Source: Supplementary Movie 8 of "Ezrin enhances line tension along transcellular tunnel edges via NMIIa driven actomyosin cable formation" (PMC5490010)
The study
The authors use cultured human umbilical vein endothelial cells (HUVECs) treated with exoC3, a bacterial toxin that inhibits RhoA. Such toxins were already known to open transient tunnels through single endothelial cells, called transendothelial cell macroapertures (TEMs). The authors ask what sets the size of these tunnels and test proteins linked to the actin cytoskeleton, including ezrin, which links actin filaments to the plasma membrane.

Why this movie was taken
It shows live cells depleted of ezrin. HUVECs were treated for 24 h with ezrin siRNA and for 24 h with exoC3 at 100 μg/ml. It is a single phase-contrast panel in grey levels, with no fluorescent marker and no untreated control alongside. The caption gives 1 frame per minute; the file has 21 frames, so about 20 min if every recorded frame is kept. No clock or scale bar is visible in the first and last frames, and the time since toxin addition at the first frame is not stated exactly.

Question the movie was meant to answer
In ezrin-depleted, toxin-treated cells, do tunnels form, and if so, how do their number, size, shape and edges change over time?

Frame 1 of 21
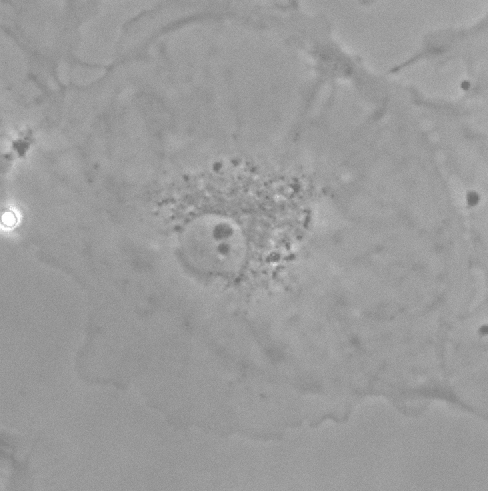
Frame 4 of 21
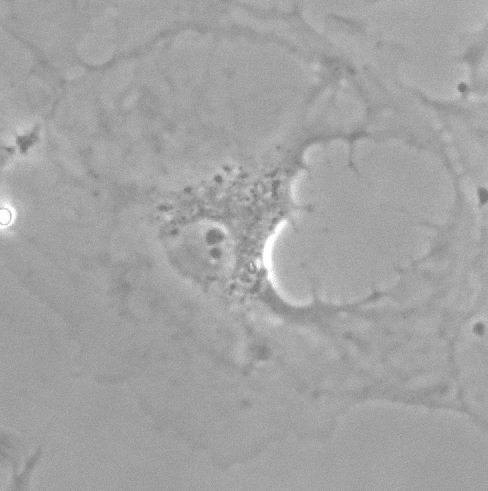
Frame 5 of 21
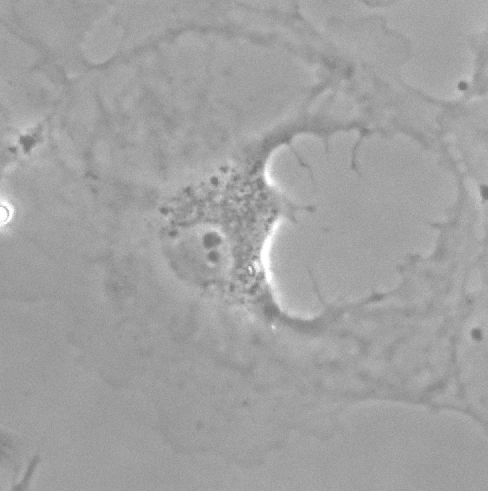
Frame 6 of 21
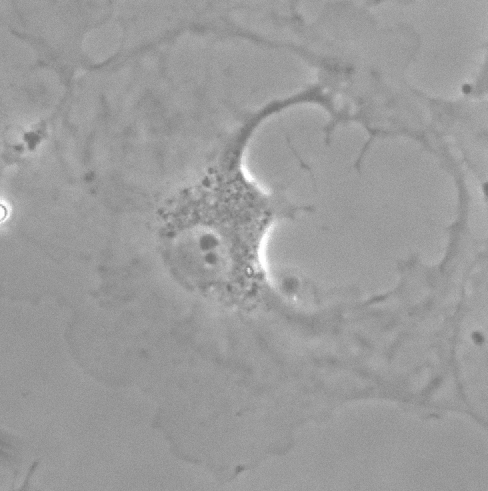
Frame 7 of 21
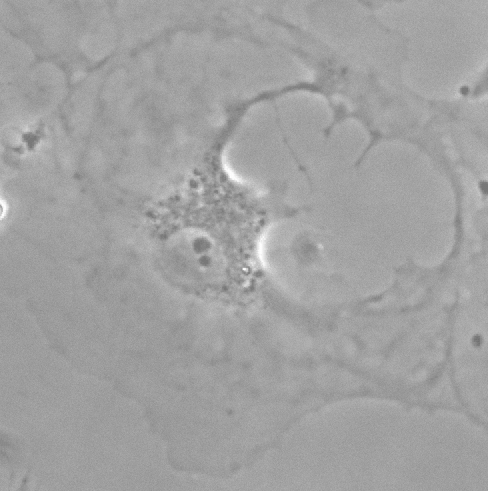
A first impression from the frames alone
The second tunnel opens where a smooth patch was visible about 19 min earlier. Frames: a rounded, low-texture patch is present at frame 1, and a round hole appears in that part of the sheet at frame 20. The first tunnel's site had no equally clear precursor. Inference: the sheet may carry a lasting weak point, either a local thin area or a refilled earlier tunnel that has not regained its cortex. If so, reopening sites are predictable and tunnel history matters.

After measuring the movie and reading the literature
Second tunnel overlaps a smooth patch seen earlier
In one toxin-treated blood-vessel cell a second hole opened over an area that had looked smooth 19 minutes earlier, but only 3 of 14 tunnel openings scored in three movies clearly followed such smoothness, about what chance would give, so a lasting weak point is not shown.

Cells poisoned by a RhoA-inhibiting toxin spread thin and open transient tunnels. The claim is that the second tunnel in this ezrin-depleted cell was foretold by a smooth patch, perhaps a lasting weak point or a refilled tunnel.

The count goes against a rule. In the three phase movies I scored 14 openings; 3 clearly followed a smooth site (1 of 2 here, 1 of 9 in Movie 6, 1 of 3 in Movie 1), roughly chance. In Movie 6, 3 of 9 opened inside an earlier tunnel's footprint, with 1.88 expected from area (P = 0.28; hand-drawn outlines). Height and actin at the patch, blind scoring and hours-long films are missing and cannot be supplied from these files.

What is seen in this cell is real but modest. Registered on the nucleus, frames 1-3 show a rounded area whose core ranks in the smoothest 3-6% of the sheet. The frame 20 hole lies over its upper-right part: 60% of the hole is inside the patch if fixed to the nucleus, 76-81% by dots or optical flow, 97% relative to the upper ridge. Random placement reaches 70% in about 7% of trials, and this event was chosen after the fact.

Persistence is mixed. The first tunnel's rim crosses the patch core in frames 5-11. Afterwards the hole centre is ordinary, with rank up to 0.40-0.58 in frame 19. Yet the future footprint holds 37-76% of the smoothest upper sheet in frames 12-19, against 23-26% by area; the single smoothest point is inside it in most of these frames but not in frame 19. So a weak, spatially loose bias toward smooth sheet survives here.

Other cases point both ways. The first tunnel opened at median texture and an equally large smooth area never opened. Movie 6 tunnel C (rank 0.03-0.22) and Movie 1's lower-left tunnel (0.02-0.19, larger window) did open in smooth sheet; Movie 1's third did not, with debris nearby. In a LifeAct movie the future site was only moderately actin-poor (rank 0.32 to 0.20). Sheet that refilled tunnel 1 is smooth at first but rougher a frame later, which weakens the scar idea.

The ordinary explanation is that tunnels favour broad, thin, actin-poor sheet, the state already proposed for this toxin (PMC10959525), with chance supplying the match. Thinness and weakness are inferred, not measured. The source paper's ezrin figures and supplement do not map opening sites, and I found no paper on same-site reopening. Recurrent compartments stay possible, at about 12%.

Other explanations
1. Lasting thin or actin-poor compartment framed by ridges (about 17%). For: ridge and bright node bound the patch in frames 1-5; partial persistence of smoothness in the footprint; tunnels C in Movie 6 and lower-left in Movie 1. Against: hole-centre texture ordinary in frames 15-19; smoothest point outside the footprint in frame 19; 9 of 14 or more openings had no such sign; in LifeAct Movie 2 the future site was only moderately actin-poor (rank 0.32 falling to 0.20).
2. Refilled earlier tunnel, scar or memory (about 7%). For: freshly resealed tunnel 1 is smooth (SD 1.33-1.39, frame 20); Movie 6 tunnels H, I, M lie in earlier footprints. Against: resealed sheet is 1.27-1.9 one frame later (focus or a new tunnel could contribute); 3 of 9 against 1.88 expected, P = 0.28; no tunnel was seen closing at the patch.
3. Focus or drift artefact alone (about 4%). For: texture rises from frame 1 to 3 at most cell sites scored (left sheet 2.19 to 3.32). Against: within-frame rank of the core stays at 3-6%.
4. Tension returning as tunnel 1 closes could set the timing of tunnel 2; compatible with any of these, untested in one cell.

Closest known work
Nearest: PMC10959525 (opened by keyword passages; eLife 2024). Same toxin and cell type; lower cell height and an irregular F-actin mesh with large actin-free zones favour nucleation. Differs: population averages, no prediction of single sites, no site memory. Left as new: only that one hole overlapped a patch visible 19 frames earlier, and an unproven possibility of recurrent sites. PMC5490010 (source, opened): width control, several tunnels per cell, no site prediction. PMC8185649 (opened by keyword): WAVE complex and tunnel closure. Ng et al. 2017 and Tsai et al. 2022 known only as cited in PMC10959525. Eight searches returned no paper on same-site reopening; open titles and abstracts only.

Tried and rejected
My first reading that smoothness was simply lost before opening: corrected, since the footprint-wide score shows partial persistence though the centre does not. Nucleus-fixed comparison alone: the sheet deforms. Optical flow: three settings agree on the hole site (228-235, 70-75), but a control dot went to (178-182, 92-98) while visible frame 1 dots lay near x 207-223, so not exact. My eye impression that Movie 1 had no smooth precursor: measured as 1 clear, 1 mixed (0.01-0.55) and 1 against, of 3. Movie 6 footprints and closing times are hand-drawn; area fraction is 0.53 for the last event. Movie 9 starts with the tunnel open. A check saturated.

